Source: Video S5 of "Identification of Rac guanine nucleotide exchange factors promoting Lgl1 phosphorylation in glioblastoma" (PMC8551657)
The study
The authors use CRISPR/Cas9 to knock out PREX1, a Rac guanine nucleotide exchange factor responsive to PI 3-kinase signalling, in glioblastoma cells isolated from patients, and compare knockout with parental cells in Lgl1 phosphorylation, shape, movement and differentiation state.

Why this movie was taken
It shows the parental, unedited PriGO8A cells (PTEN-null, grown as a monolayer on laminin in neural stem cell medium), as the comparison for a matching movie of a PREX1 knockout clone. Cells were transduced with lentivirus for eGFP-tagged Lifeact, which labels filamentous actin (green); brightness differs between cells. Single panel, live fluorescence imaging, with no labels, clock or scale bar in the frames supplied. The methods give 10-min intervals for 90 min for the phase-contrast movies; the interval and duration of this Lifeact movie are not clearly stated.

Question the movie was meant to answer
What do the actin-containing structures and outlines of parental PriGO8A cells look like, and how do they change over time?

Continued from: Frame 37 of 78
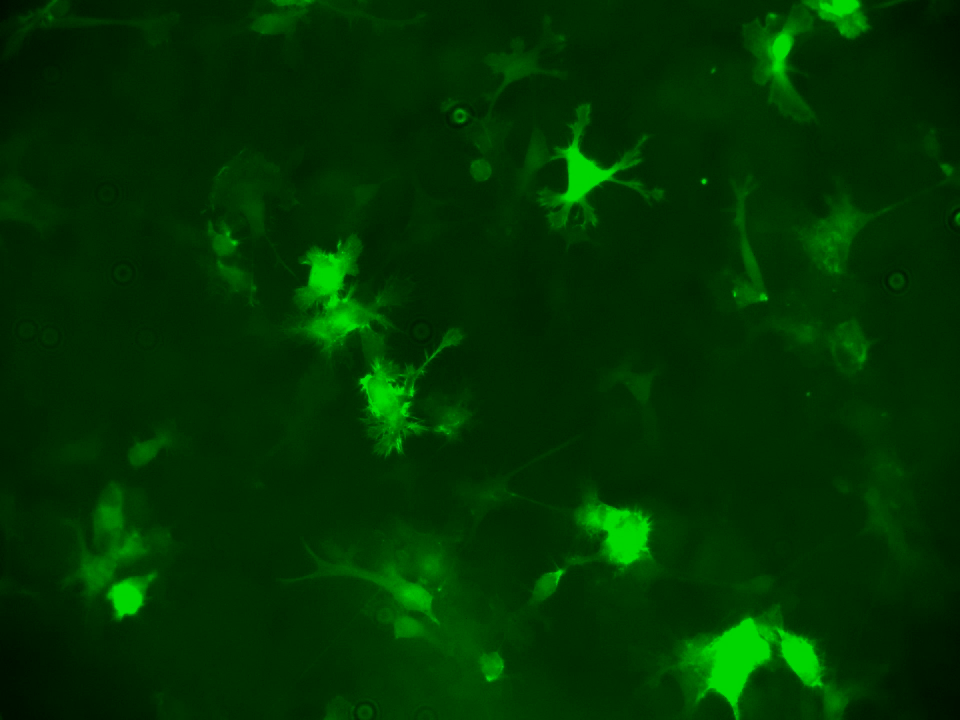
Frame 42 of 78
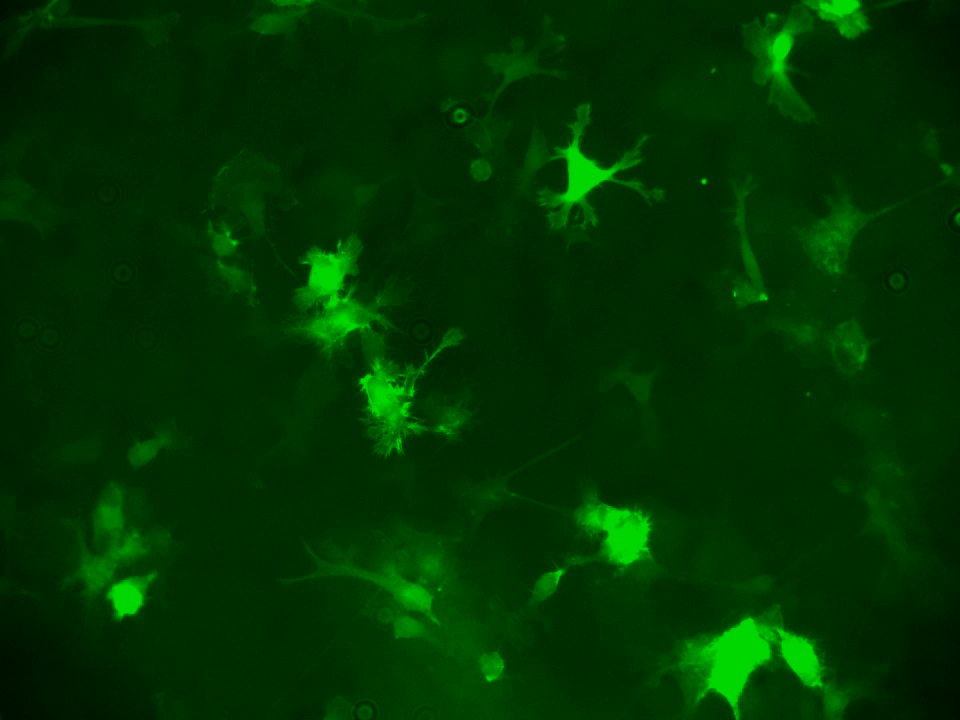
The cells show no visible actin remodelling or movement over this interval: the spiky cell's radiating lower fans, the compact partner's sheet-like margins and the spike-ringed lower-left body all stay matched. This is what the six-frame hold predicts, so it does not show whether the recent re-spreading is stable.

The held view does bring out a polarized actin layout in a weakly labelled cell beside the uppermost chain cell. It spreads a broad, thin, curved sheet with a faintly brighter rim on the side away from the chain, and from the opposite side a fine thread runs back toward the chain. In other migrating cells, an actin-rimmed sheet in front and a thin tether behind mark a lamellipodium and a trailing process or retraction fibre. This cell is therefore probably polarized away from the chain, perhaps through Rac activity at the sheet, though one exposure cannot show that it is advancing.

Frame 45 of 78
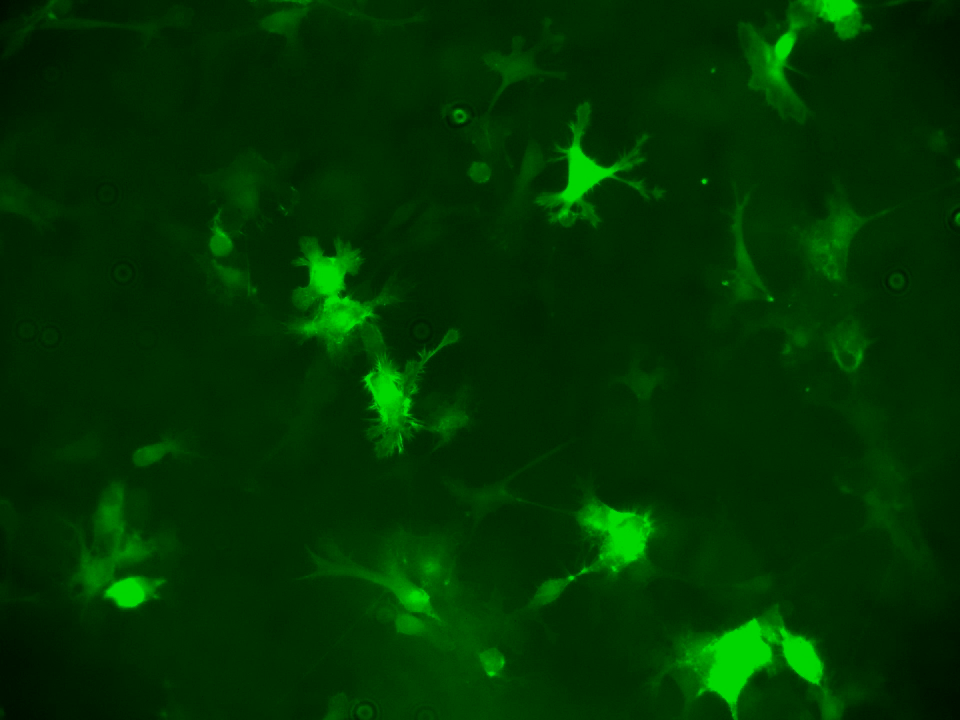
The cells remodel again in one jump, on the six-frame hold's schedule, many exchanging thin attachments for sheets or smooth bodies. The weakly labelled cell beside the uppermost chain cell has lost its thread toward the chain, leaving bright actin flecks near that side, which fits a withdrawn tether. Its curved sheet has lost its faint rim without advancing, so my polarized-migration reading is weaker.

The lower-left body sheds most of its spikes and elongates into a smooth oval with a tapered process, again favouring retraction fibres. The sheet-bearing cell joins its side ruffle and lower fan into one continuous sheet, and the ragged bright cell re-spreads a margin; both would fit Rac-driven branching. The contact between that cell and the spindle has drawn out into a thin, beaded process, as a link under tension might.

The spiky cell regains side spikes on its long process while the paddle tip persists, so spikes and tip again change separately. The multi-armed cell's lower fan now includes a rounded lobe. The dim cell that lay against it is no longer visible separately, so the lobe may be that cell tucked between the arms rather than a ruffle.

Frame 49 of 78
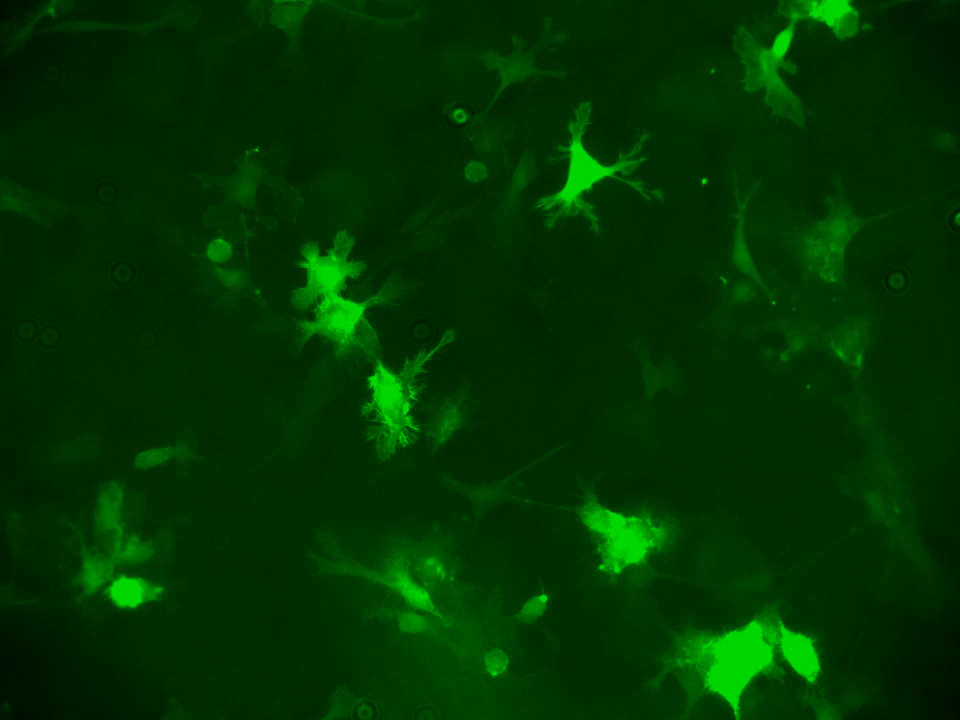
The ragged bright cell and its spindle neighbour have separated in the latest sampling step. Their beaded link is gone, and the spindle has shortened and shifted away, keeping a bright bead of actin at the end that faced its neighbour. A thin process under tension that releases and recoils would fit, with myosin contraction gathering actin at the tip. The ragged cell keeps bright flecks near the lost contact but spreads a hazy, toothed margin on its opposite side. Contact-triggered repulsion is possible, though one encounter cannot show it.

The spiky cell loses the thin bridge to its dim neighbour. The paddle on its long process narrows without yet disappearing, as the side spikes nearer the body lengthen, so tip and spikes still change independently. The uppermost chain cell splits a frayed corner into two toothed arms, and the multi-armed cell frays the tips of its lower arms, a rounded lobe remaining between them, its body still fixed.

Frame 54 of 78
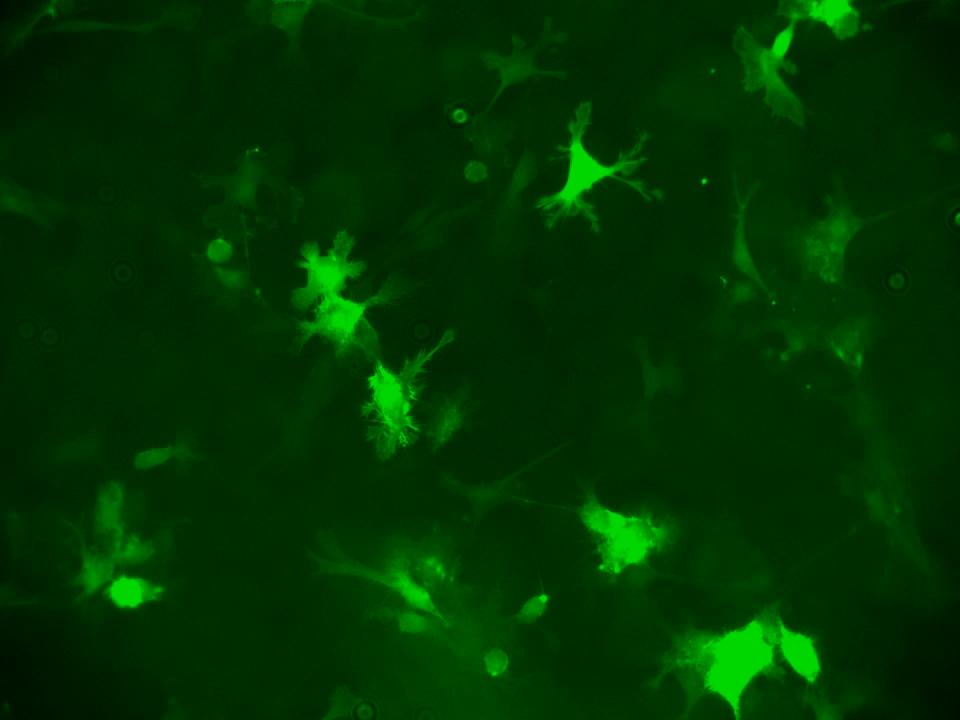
The cells show no visible actin remodelling or movement over this interval: the uppermost chain cell's toothed fans, the spiky cell's lengthened side spikes and the multi-armed cell's frayed tips all stay matched. This is what the six-frame hold predicts, so it does not show whether the spindle has finished recoiling or the ragged bright cell's new margin is stable.

The held view does qualify that separation. A fine spike projects from the spindle's actin bead, but it points away from the line of the broken link, and similar spikes stood at this end while the link was intact, so it is probably a filopodium rather than a remnant. The ragged cell also appears to remain joined by a thin, beaded thread to a weakly labelled, forked neighbour on the side toward the chain. Contact alone therefore need not make this cell withdraw, which weakens the repulsion reading and leaves tension-driven breakage of one link as the simpler guess, though one exposure cannot show whether the remaining thread is under tension.

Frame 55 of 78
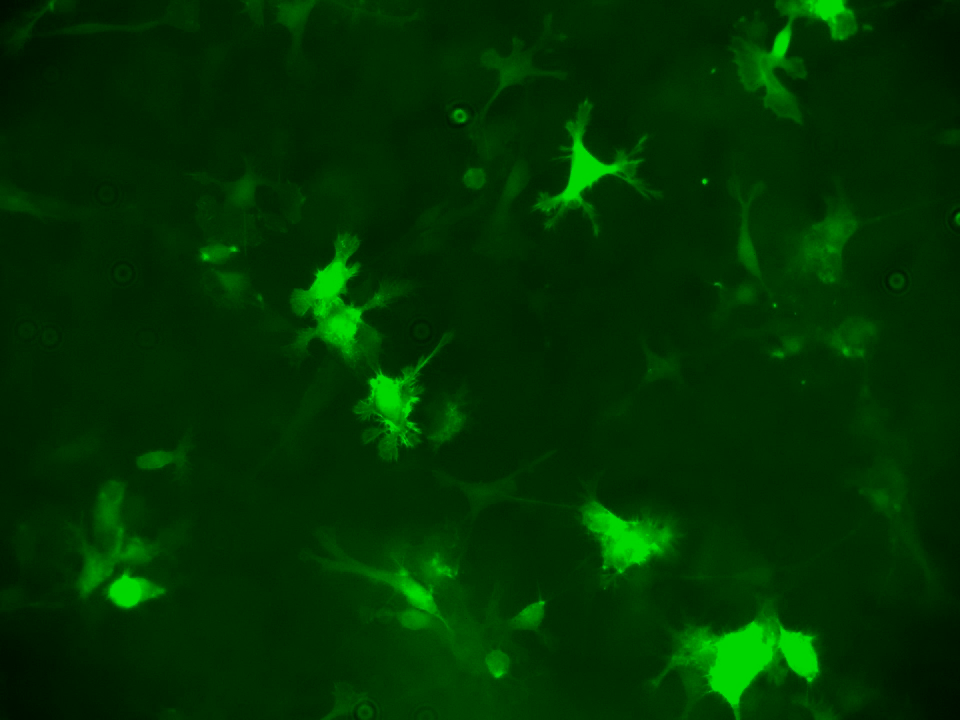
The spiky cell reorganizes its actin from bristling bundles toward webbed sheets at one end. Its lower fans round into separate petal-like lobes with fine ribs, as expected if branched actin, perhaps Rac-driven, fills between bundles. Meanwhile its long process thins, all but losing its paddle and most side spikes along its outer half, so spreading and spike loss occur together in one cell. The uppermost chain cell does the reverse, drawing several toothed fans into a narrower body with one main frayed arm, probably through contraction. The lower-left oval rounds up beside its still-spread process, with only a small spike or two left.

The separated spindle re-spreads into a broader, tapered shape, its actin bead shrinking, so its recoil was partly reversible. A faint thread again spans much of the gap to the ragged bright cell, which puts out a few spikes there while spreading a more clearly toothed margin elsewhere; its thread to the forked neighbour persists. This again argues against contact forcing lasting withdrawal. The small round cell left of the chain flattens, with bright actin at its ends. The multi-armed cell only frays its tips further. The jump fits the six-frame hold.

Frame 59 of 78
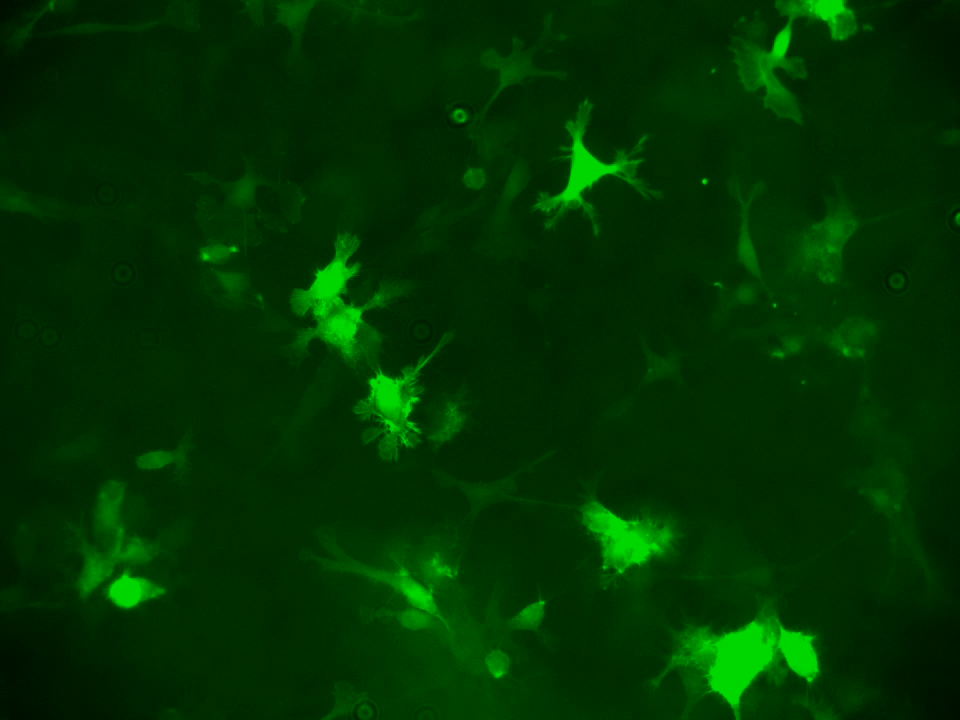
The cells show no visible actin remodelling or movement over this interval: the spiky cell's petal-like lower lobes, the uppermost chain cell's frayed arm and the ragged bright cell's toothed margin all stay matched. This is what the six-frame hold predicts, so it does not show whether the lobes will last or whether the spindle has finished re-spreading.

The held view does show that a front need not last. The weakly labelled cell beyond the small flattened cell is the one that earlier spread a rimmed sheet away from the chain. It now has only pointed processes on that far side and spreads very thin, curved sheets on its other flanks, one down to the small flattened cell and one facing the chain with a faint toothed rim. Branched actin, perhaps Rac-driven, probably supports both sheets. Its spreading has thus switched sides rather than carrying it steadily outward, and in other cells competing lamellipodia often reduce net travel, but one exposure cannot show whether either sheet is advancing.

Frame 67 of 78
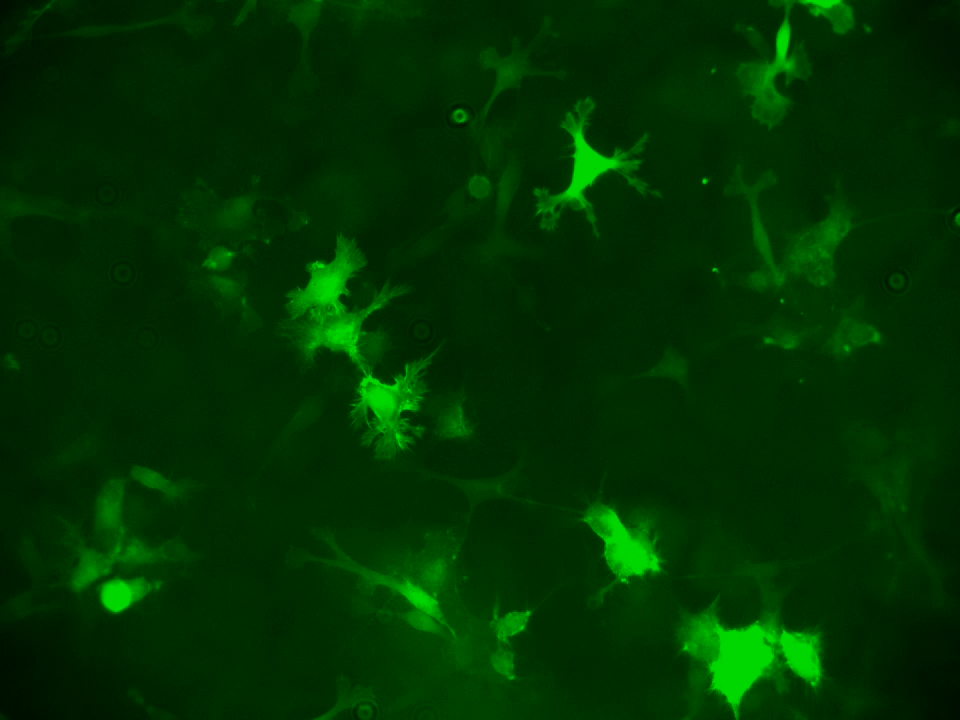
The ragged bright cell trades broad spreading for directed extension over what are probably two sampling steps. It draws into two bright lobes joined at a waist, so it may be two touching cells rather than one, and from its lower end the spikes give way to a short, fan-tipped process toward the spindle. Local branched actin, perhaps Rac-driven, could build that tip while contraction narrows the body. The spindle broadens, sharpens its actin-rich corner and then becomes spiky; the thread from that corner toward the ragged cell becomes clearer, though the new process extends beside it rather than along it. This renewed approach makes lasting contact repulsion unlikely, supporting breakage of the earlier link under tension.

The spiky cell reverses its webbing: its petal-like lobes become radiating bundles, and its long process shortens into a feathered fan, regaining outer spikes. A bundled, spiky bridge now joins it to the compact partner. The uppermost chain cell re-spreads toothed margins. The lower-left body, already rounded, stays round and shifts only part of a diameter away from its now toothed process. The multi-armed cell mainly remodels its tips. The brightest parental cells thus repeatedly interconvert actin forms, with little net travel.

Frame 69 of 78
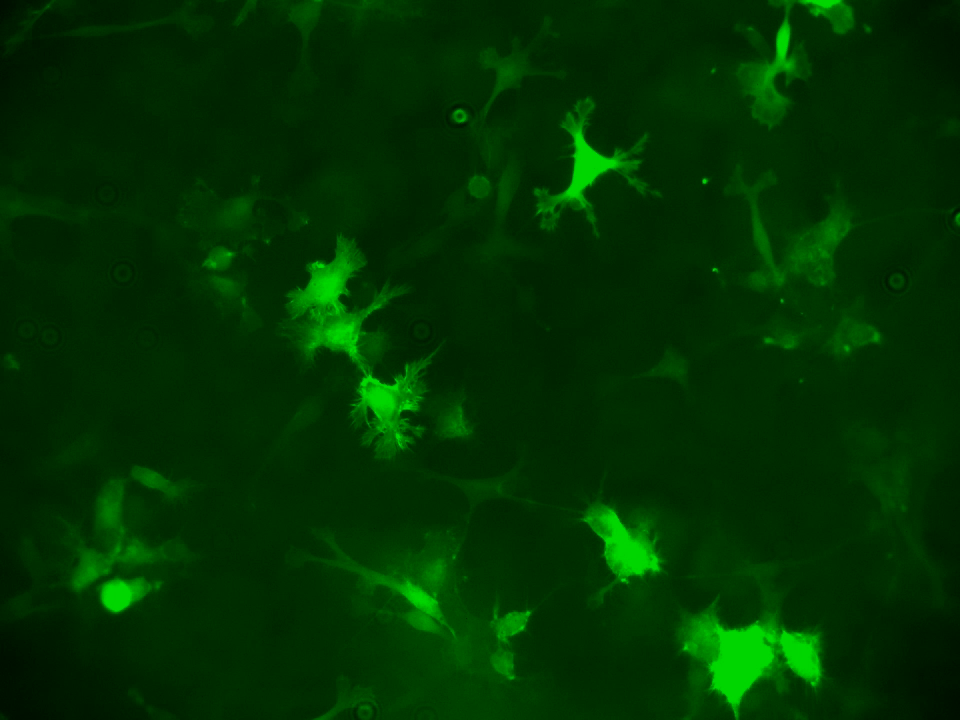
The cells show no visible actin remodelling or movement over this interval: the spiky cell's radiating bundles and feathered fan, the multi-armed cell's frayed tips and the ragged bright cell's fan-tipped process all stay matched. This is what the six-frame hold predicts, so it does not show whether that process will reach the spindle.

The held view does sharpen the question of why the lower-left cell has rounded. Its body is now a smooth, nearly circular disc without visible spikes, while the adjoining toothed piece stays spread and much dimmer, as thin cytoplasm would. Cells entering mitosis also round up, as do dying cells, so either remains possible. But this cell rounded and re-spread earlier without dividing, and the piece beside it is still spread, so myosin-driven contraction of the body away from an anchored process is the simpler guess. Brightness cannot separate cortical actin from thickness here.

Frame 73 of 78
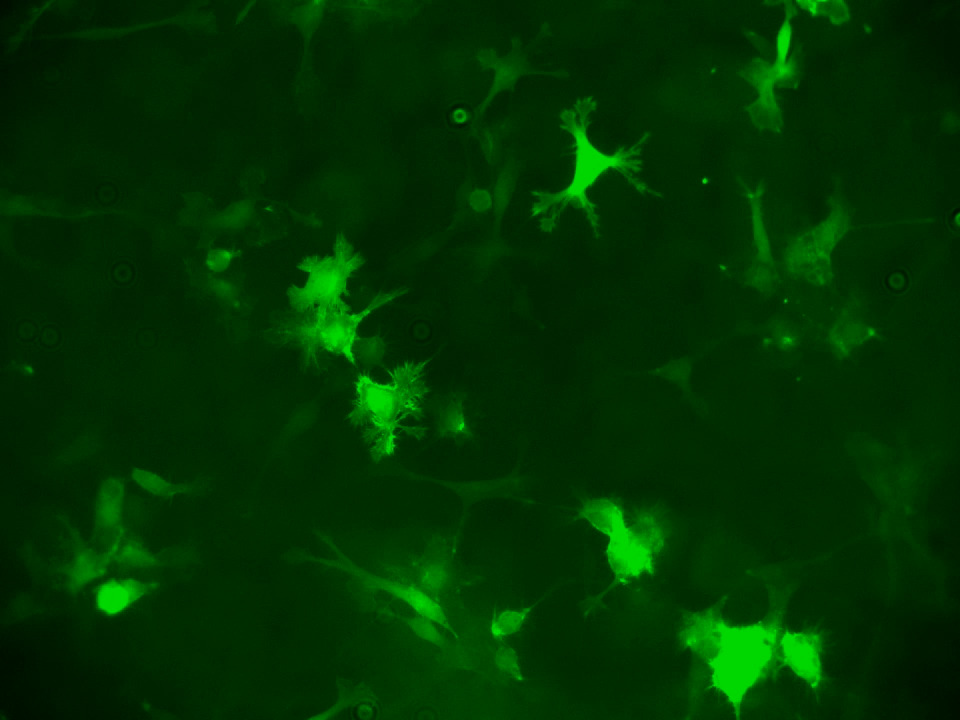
The spiky cell shifts its spreading from one end to the other. Its upper process broadens into a bushy fan as its longest spike shortens, while its lower radiating fans collapse into a narrow, bright stump and a thin side arm. Local branched assembly above, perhaps Rac-driven, and retraction below would fit. Its bundled bridge to the compact partner has withdrawn into a pointed spur on the partner's side, with at most a faint strand crossing the gap.

The ragged bright cell lengthens and splays its process toward the spindle, so this protrusion lasts across a sampling step. It also opens its far end into a ruffled sheet and spreads a spiked, hazy margin, so its extension is no longer confined to one direction. The spindle meanwhile loses spikes and becomes rounder, with actin still concentrated at one corner and its thread still reaching toward the ragged cell.

The lower-left body stays compact, only slightly less circular, against its spread process. It has neither divided nor fragmented, so contraction remains the simplest reading, but mitotic rounding or early death is not excluded without a nuclear label. The multi-armed body stays anchored. The jump again fits the six-frame hold.

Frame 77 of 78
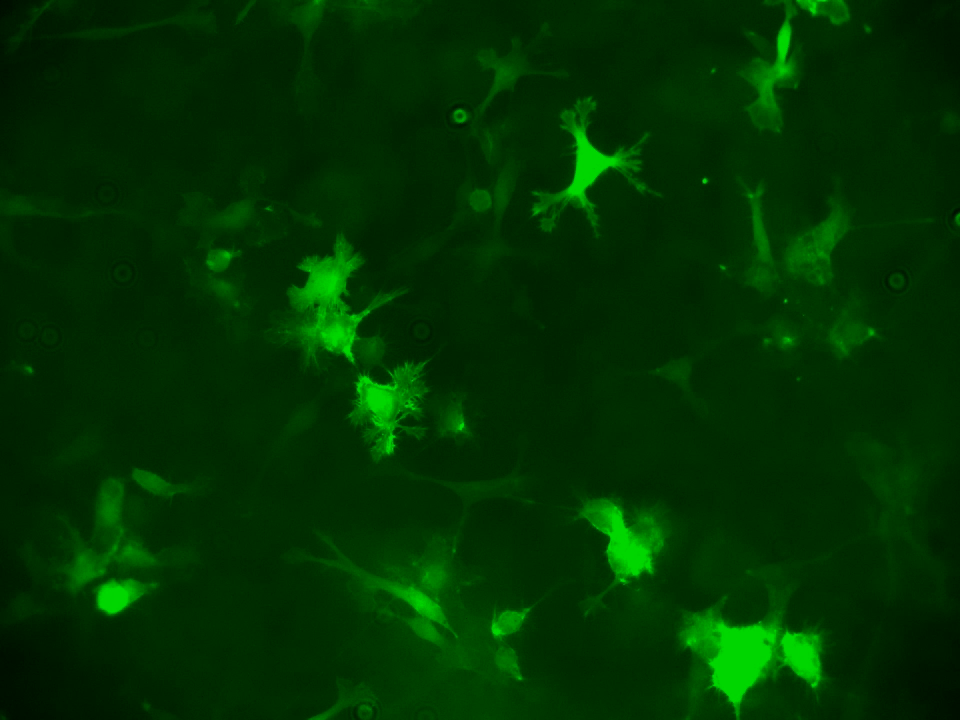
The cells show no visible actin remodelling or movement over this interval: the spiky cell's bushy fan and narrow stump, the ragged bright cell's splayed process and the compact lower-left body all stay matched. This is what the six-frame hold predicts, so the movie ends without showing whether the spiky cell's shift of spreading lasts.

The held view does show how locally actin is organized. The multi-armed cell ends one arm in rounded, toothed fans and another in straight, finger-like bundles, though both share one cytoplasm and one Lifeact level. Branching and bundling are therefore probably set at each tip, perhaps by local PIP3, Rac and adhesion, rather than by one cell-wide Rac level. PREX1's contribution can be judged only against the knockout movie.

